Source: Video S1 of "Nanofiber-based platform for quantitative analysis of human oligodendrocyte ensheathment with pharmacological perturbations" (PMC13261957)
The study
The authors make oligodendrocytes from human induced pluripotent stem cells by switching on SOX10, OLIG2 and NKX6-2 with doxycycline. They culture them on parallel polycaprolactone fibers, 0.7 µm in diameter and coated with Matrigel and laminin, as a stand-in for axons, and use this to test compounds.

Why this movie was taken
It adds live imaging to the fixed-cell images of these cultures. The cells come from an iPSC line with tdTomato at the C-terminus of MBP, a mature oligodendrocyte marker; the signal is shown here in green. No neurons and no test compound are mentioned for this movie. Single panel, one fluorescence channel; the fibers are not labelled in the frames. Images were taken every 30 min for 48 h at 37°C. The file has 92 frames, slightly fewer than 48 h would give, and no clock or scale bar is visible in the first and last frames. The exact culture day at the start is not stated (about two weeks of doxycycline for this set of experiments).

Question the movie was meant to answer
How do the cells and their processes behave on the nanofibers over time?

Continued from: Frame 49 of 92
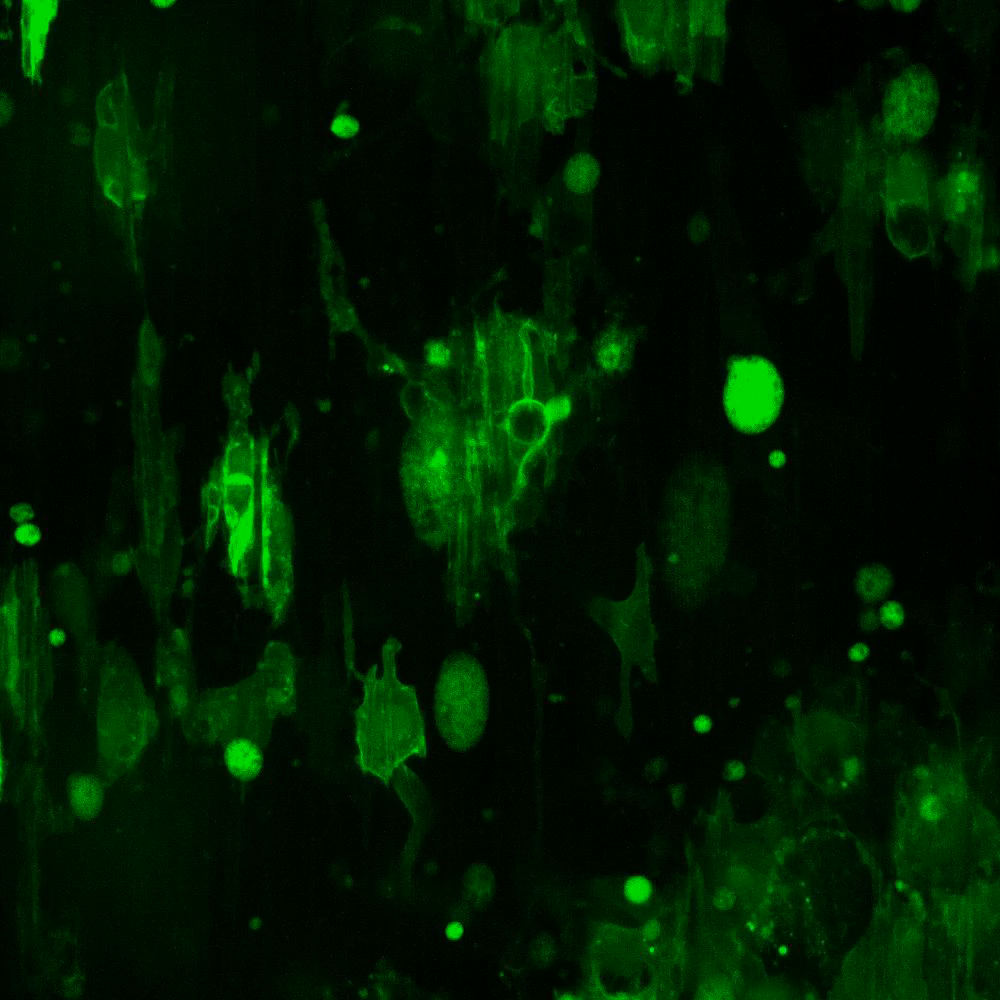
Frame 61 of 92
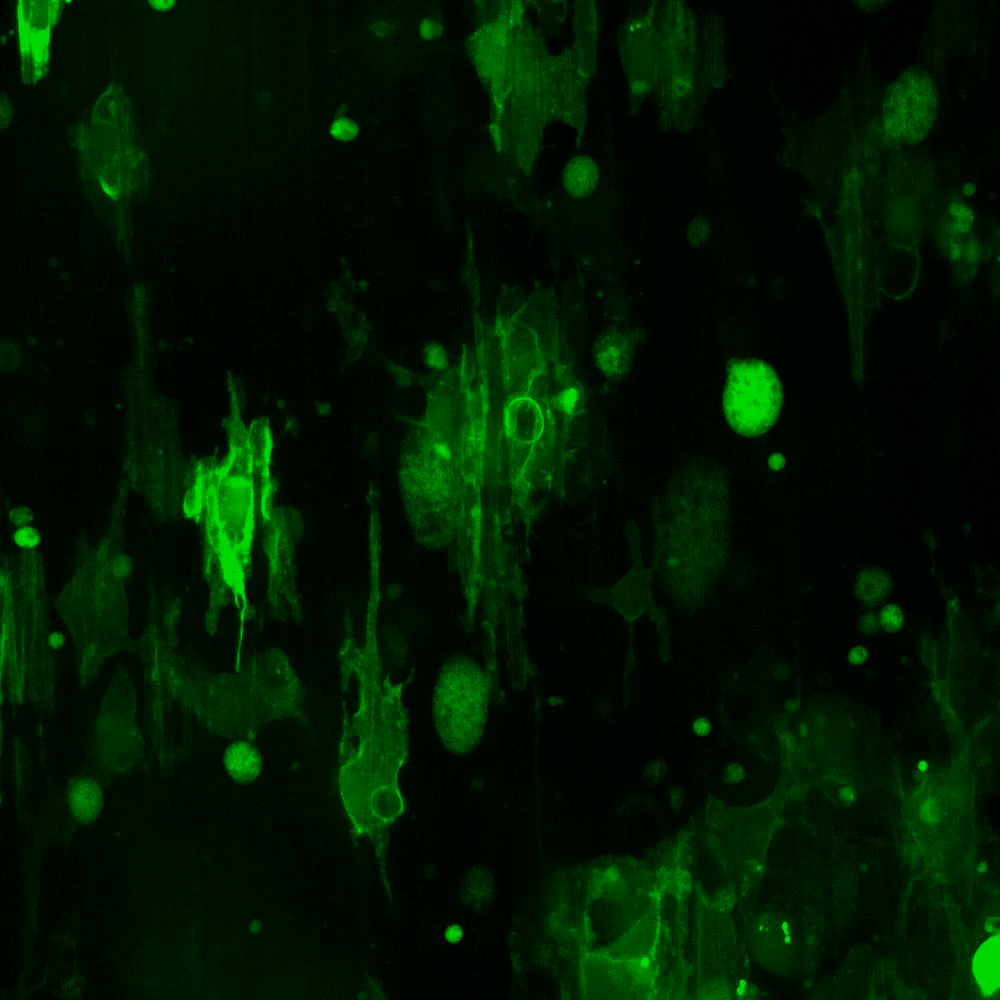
The oligodendrocytes alternate between gathering membrane and long, fiber-aligned extension. The relocated spiky cell first spreads a toothed lower edge, then over about 4 h draws out along the axis, its oblique arm replaced by a straight tail. In the last hour, a short stalk on its upper side shoots out several times its length as an older thread beside it fades. The brightest left cell drops a thin process at about the same time. Such bursts probably combine actin- and microtubule-driven growth with membrane already in store, since new MBP synthesis would be too slow.

The ragged central cell lengthens its streaks both ways along the axis, while the off-axis process by its upper flank breaks down to a faint remnant. Its round, MBP-rimmed bubble lasts all 6 h, so this one is more likely a stable vacuole or membrane loop than a bleb. The small three-armed cell first forks its upper arm into two parallel fingers, which lengthen for about 3 h, probably along separate fibers. Over the last 2 h the fingers thin and shorten while a new arm grows the opposite way.

In the corner network, faint branching sheets partly cover the gap and the specks become fewer, favouring remodelling over my suggested breakdown.

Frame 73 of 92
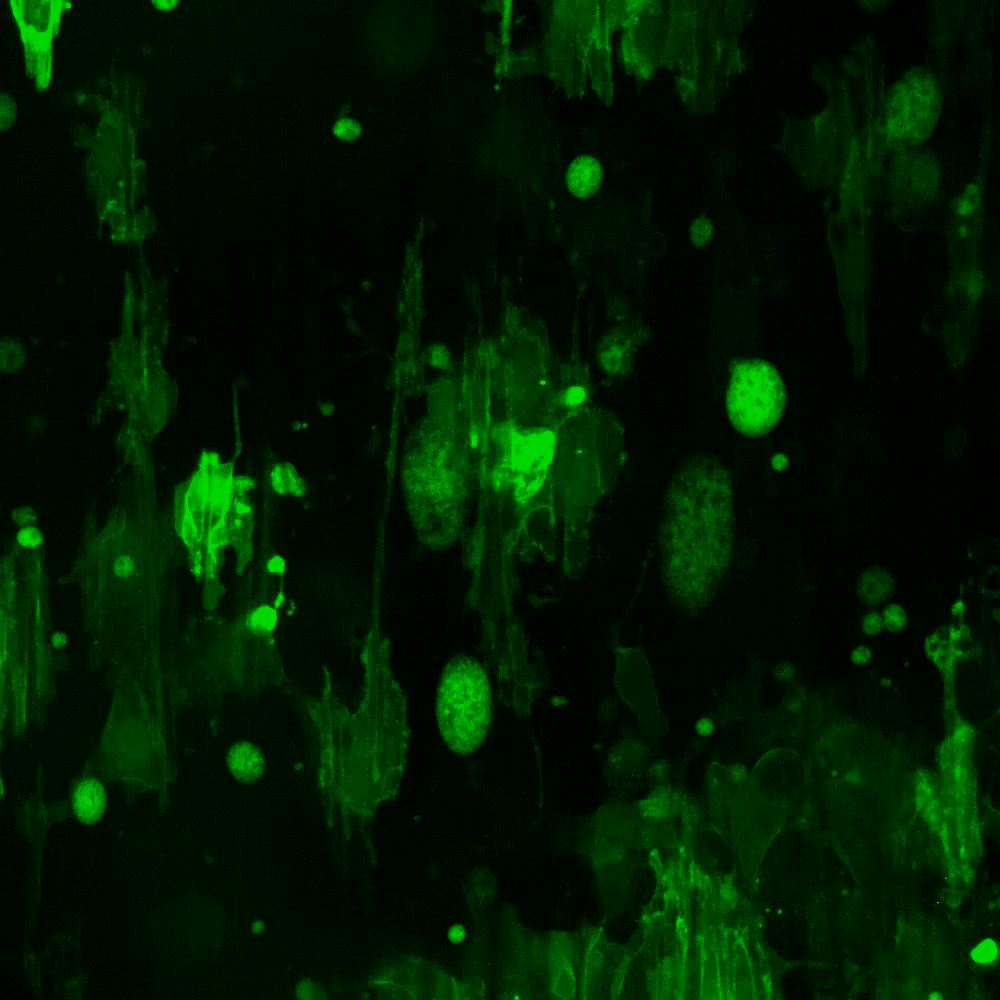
Membrane growth and local failure now occur side by side among the oligodendrocytes. The spiky cell extends its upper process nearly threefold within about 2.5 h; the process persists with membrane collected along its outer part, though its tip draws back slightly, while the body smooths, loses its ring and finally spreads a new fringe. A held long arm probably lets the body reshape without losing its anchorage.

Beside the brightest left cell, a faint strip brightens within half an hour, becomes perforated and breaks into bright spheres, all within the last 2 h. Contraction probably concentrated its MBP before fragmentation, from either a dying neighbour or a shed sheet. The cell itself survives but withdraws its lower process. At the far side of the corner network, another sheet begins to condense in the last hour as its tip breaks up into lobes.

My reading of the central cell's bubble as a stable vacuole was wrong: its lower part fills with bright, holed membrane from mid-interval, then the rim vanishes, perhaps through folding or collapse.

The three-armed cell has drawn its arms into one smooth, axis-aligned body. Between the corner network and the lower edge, a sheet with dense parallel streaks expands upward; the corner sheets were streaked at the start too, so this is renewed fiber engagement.

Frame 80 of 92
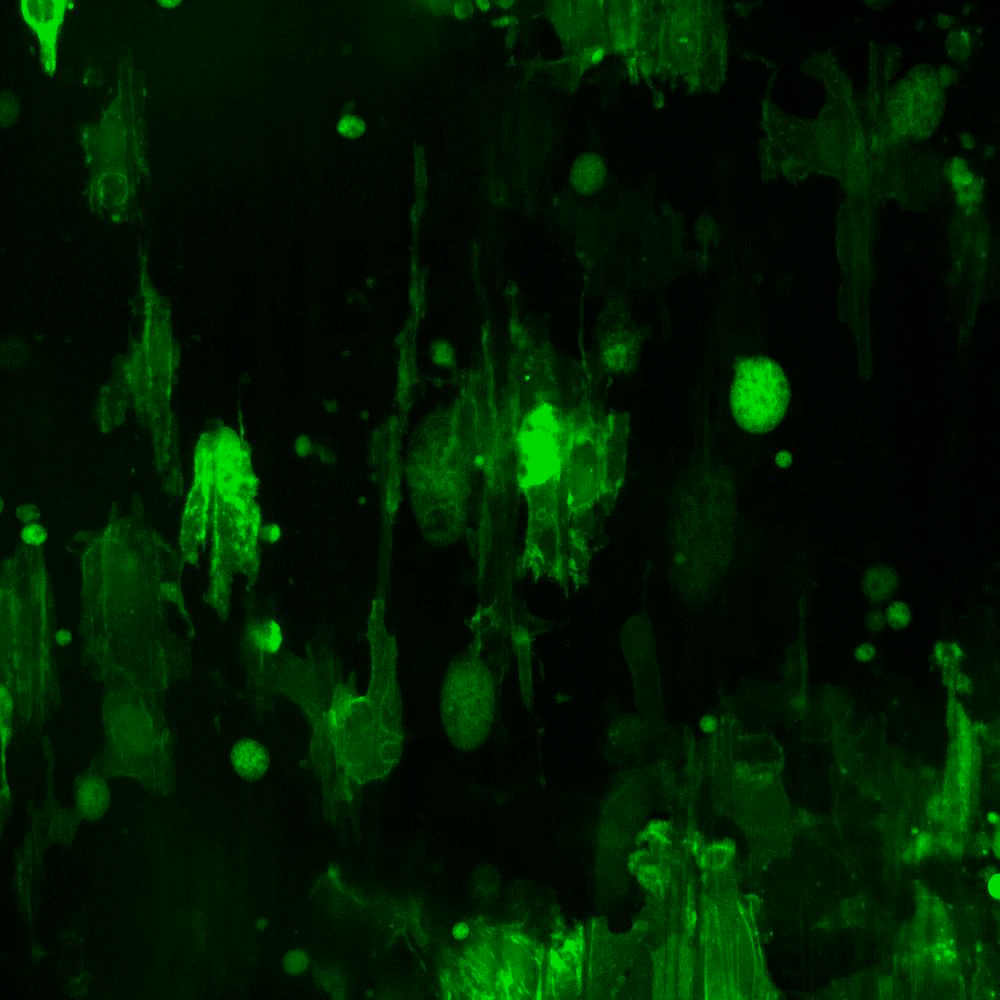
The oligodendrocytes now pull apart into more separate, fiber-aligned units, spreading along the axis while many crosswise contacts fail. The brightest left cell fills out and sends a striped skirt down the fibers. Its lower edge first slants toward the faint neighbouring sheet, then straightens within the last hour, leaving a hooked remnant. The left-hand chain also separates, as its spindle narrows and loses its broad connection to the sheet below.

The central cell's bright mass compacts, and in the second half a fringed sheet emerges beneath it. The earlier membrane collapse was therefore not terminal; actin-driven spreading probably resumed.

The spiky cell's upper process first draws back for about 2 h, then in the last 1.5 h extends past its earlier reach. A dim sheet from the foot of the left-hand group spreads across to its body until a taut, straight edge joins them. The body then rounds, suggesting cortical tension behind a held arm, while the dim sheet slides along its flank.

The far corner sheet contracts into a dense band within the first hour, and its frayed tip pulls away, a slower version of the strip's failure. The strip's fragments lose their connecting thread, consistent with dying material. The streaked sheet beside the corner network stays aligned, but its upper ends curl into bright lobes, probably recoiling membrane.

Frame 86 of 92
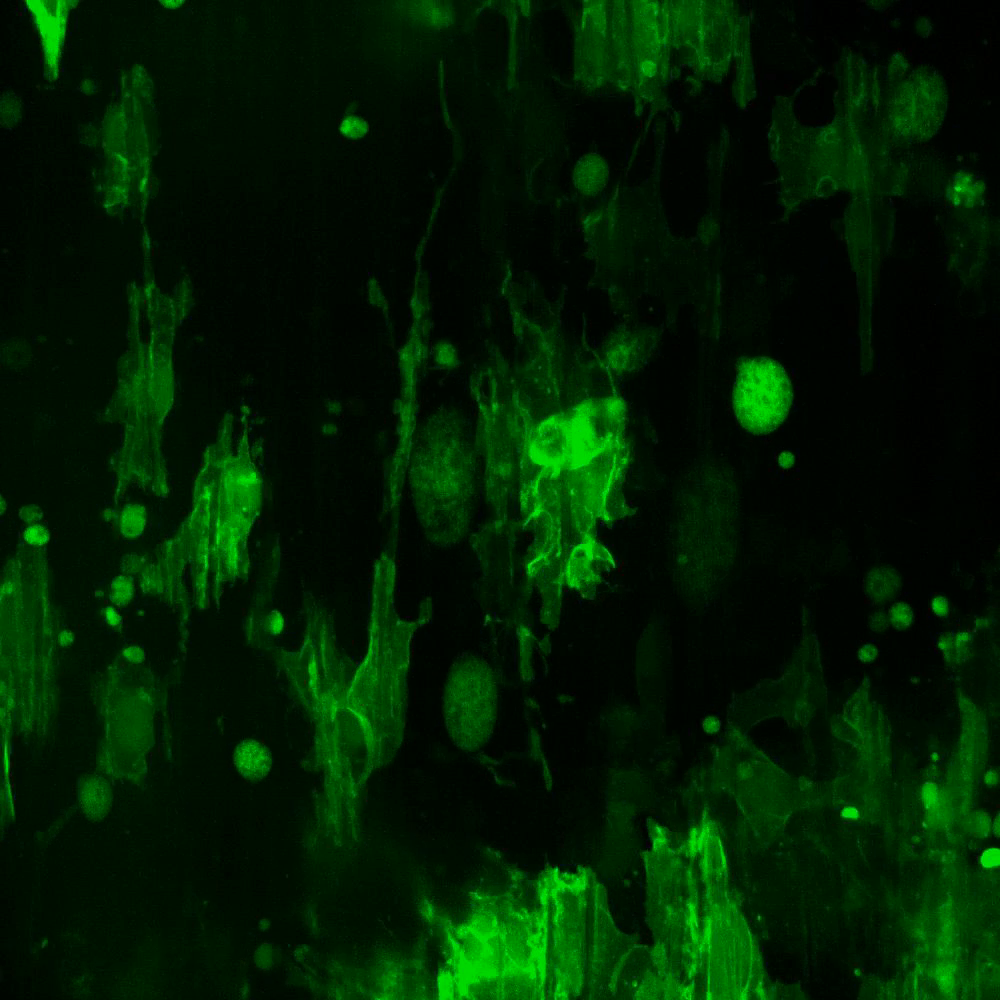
One MBP-positive sheet now breaks down while its neighbours go on extending. The faint sheet in the left-hand group shrinks to a toothed, textured strip within half an hour, then breaks into bright lobes by 1 h, which later separate into spheres. This repeats the earlier strip's sequence of contraction then fragmentation, and probably reflects cell death, although a dim rounded body below persists, so local sheet loss remains possible. The far corner sheet also sheds spheres from its ends, yet a band of it remains. The brightest left cell briefly bridges to the failing sheet, squares up, then fans obliquely into the vacated space over the last hour, probably because that space is now free to enter.

The spiky cell and the dim sheet beside it brighten and overlap, so they look like two broad arms of one cell. A sharp membrane edge runs between them, however, so they are probably two cells sharing the same fibers. From their joint lower end a tail runs down the axis and later shortens to a fringe. The spiky cell's upper process forks and shortens a little, then lengthens markedly in the last half hour, so its retractions are temporary.

The central cell's dense mass spreads crosswise around a ring while its lower fringe curls into a lobe. Beside the corner network, the curled ends reopen into toothed edges, so my suggested recoil was at most transient.

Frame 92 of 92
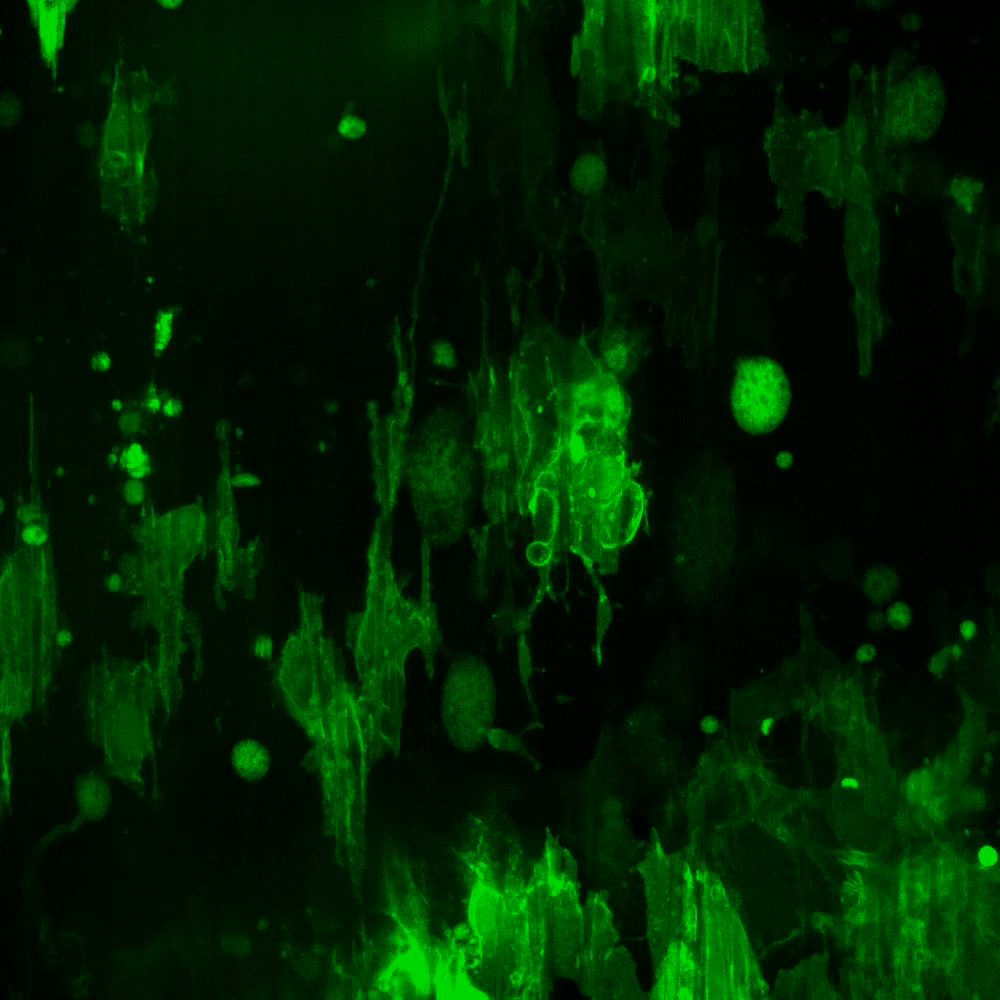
A third MBP-positive unit in the left-hand chain fails. The spindle is still intact at 1 h, condenses into bright strips within the next half hour and is in spheres by 2 h. This repeated sequence favours dying cells over sheet shedding, though no death marker confirms it. The upper-left cell survives, so the spindle was probably a separate neighbour and not that cell's arm.

The brightest left cell dims and divides into a narrow strip and a fan that sends a tail into the vacated space. The spiky cell keeps its long upper process, but its distal half thins and its shaft splits into strands, probably as membrane is redistributed. The sheet crossing its foot lengthens its own tail along the axis, and the two bodies become easier to tell apart. The central cell's dense mass opens into loops and rings, and slender processes grow below it.

After about 46 h, fibers clearly guide growth, yet few contacts stay unchanged. The movie shows alignment and constant remodelling; it does not establish stable wrapping or compact myelin.

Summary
Human oligodendrocytes that already express MBP explore inert fibers with membrane they rebuild within hours. The fibers bias extension along one axis. Actin, microtubules, adhesion and contractility probably set the speed, since many changes are too fast for new MBP synthesis.

In the first 7 h, cells mostly shift membrane between body and process, with little net growth. By 19 h, broad sheets have narrowed into fiber-aligned extensions; at about 16.5 h the upper-left cell's tail meets a sheet climbing from the left-hand group. From 19 to 24 h, the teardrop-shaped cell anchors an oblique process and its body follows. From about 29 h, it extends a long upper process, which draws back and regrows but is still present at 45.5 h. The ragged central cell blebs, collapses in part and spreads again.

From about 35 h, a strip, a sheet and a spindle in the left-hand group contract and fragment in turn, probably dying, while a neighbour extends into the vacated space. A sheet in the corner network condenses more slowly from about 35.5 h and sheds spheres. Parallel streaks mark the corner sheets at the start and return in an expanding sheet beside them by 36 h.

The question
Partly answered. The cells and their processes align with the fibers and remain highly dynamic: they extend in bursts, pause, retract, divide into parallel fingers and sometimes relocate whole bodies. Off-axis contacts often fail, but alignment does not guarantee persistence. Frames 15 and 39 show membrane redistribution and guided advance; 39 to 49 show relocation; 61 to 92 show a lasting long process; 73 and 82 to 92 show fragmentation. Repeated trials fit work in zebrafish, where oligodendrocytes ensheath the same axons several times before any sheath stabilizes (PMC10198724).

The movie does not show whether membrane encircles fibers or compacts. The fibers are unlabelled, cells lacking MBP are invisible, overlapping cells share one label, focus varies, and there is no flat or axonal comparison. Fiber guidance is therefore inferred from the shared axis.

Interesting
1. The mottled ovals are probably not cells. The measured ones keep their shape and stay fixed relative to one another for 46 h, without processes; several are elongated along the fiber axis, and distant ones brighten and dim together as focus shifts. One lies under the central cell and looks like part of it. They could be bead defects in the polycaprolactone that fluoresce or bind label. Confidence: fairly high that they do not behave like living cells, low for their identity. Test: image cell-free fibers, then add nuclear and membrane dyes.

2. Fragmentation strikes one group three times in about 9 h. Each time, the area of dense MBP signal rises about tenfold within half an hour. The slower corner event shows that failure is not confined to that group. Shared stress, lost contacts or a signal from dying neighbours could link the events; chance or phototoxicity could also explain them. Oligodendrocytes can also lose and regrow processes without dying (PMC3676349). Confidence: high for the sequence, low for a link. Test: live caspase and membrane-integrity reporters, spatial statistics and lower light doses.

3. An MBP-positive cell moved its body after anchoring a process, although mature oligodendrocytes are generally considered largely non-migratory. Expression of MBP may therefore precede commitment to a site when axonal signals are absent. Confidence: moderate, without a nuclear label. Test: track nuclei, inhibit myosin II, and compare fibers with neuron co-culture.

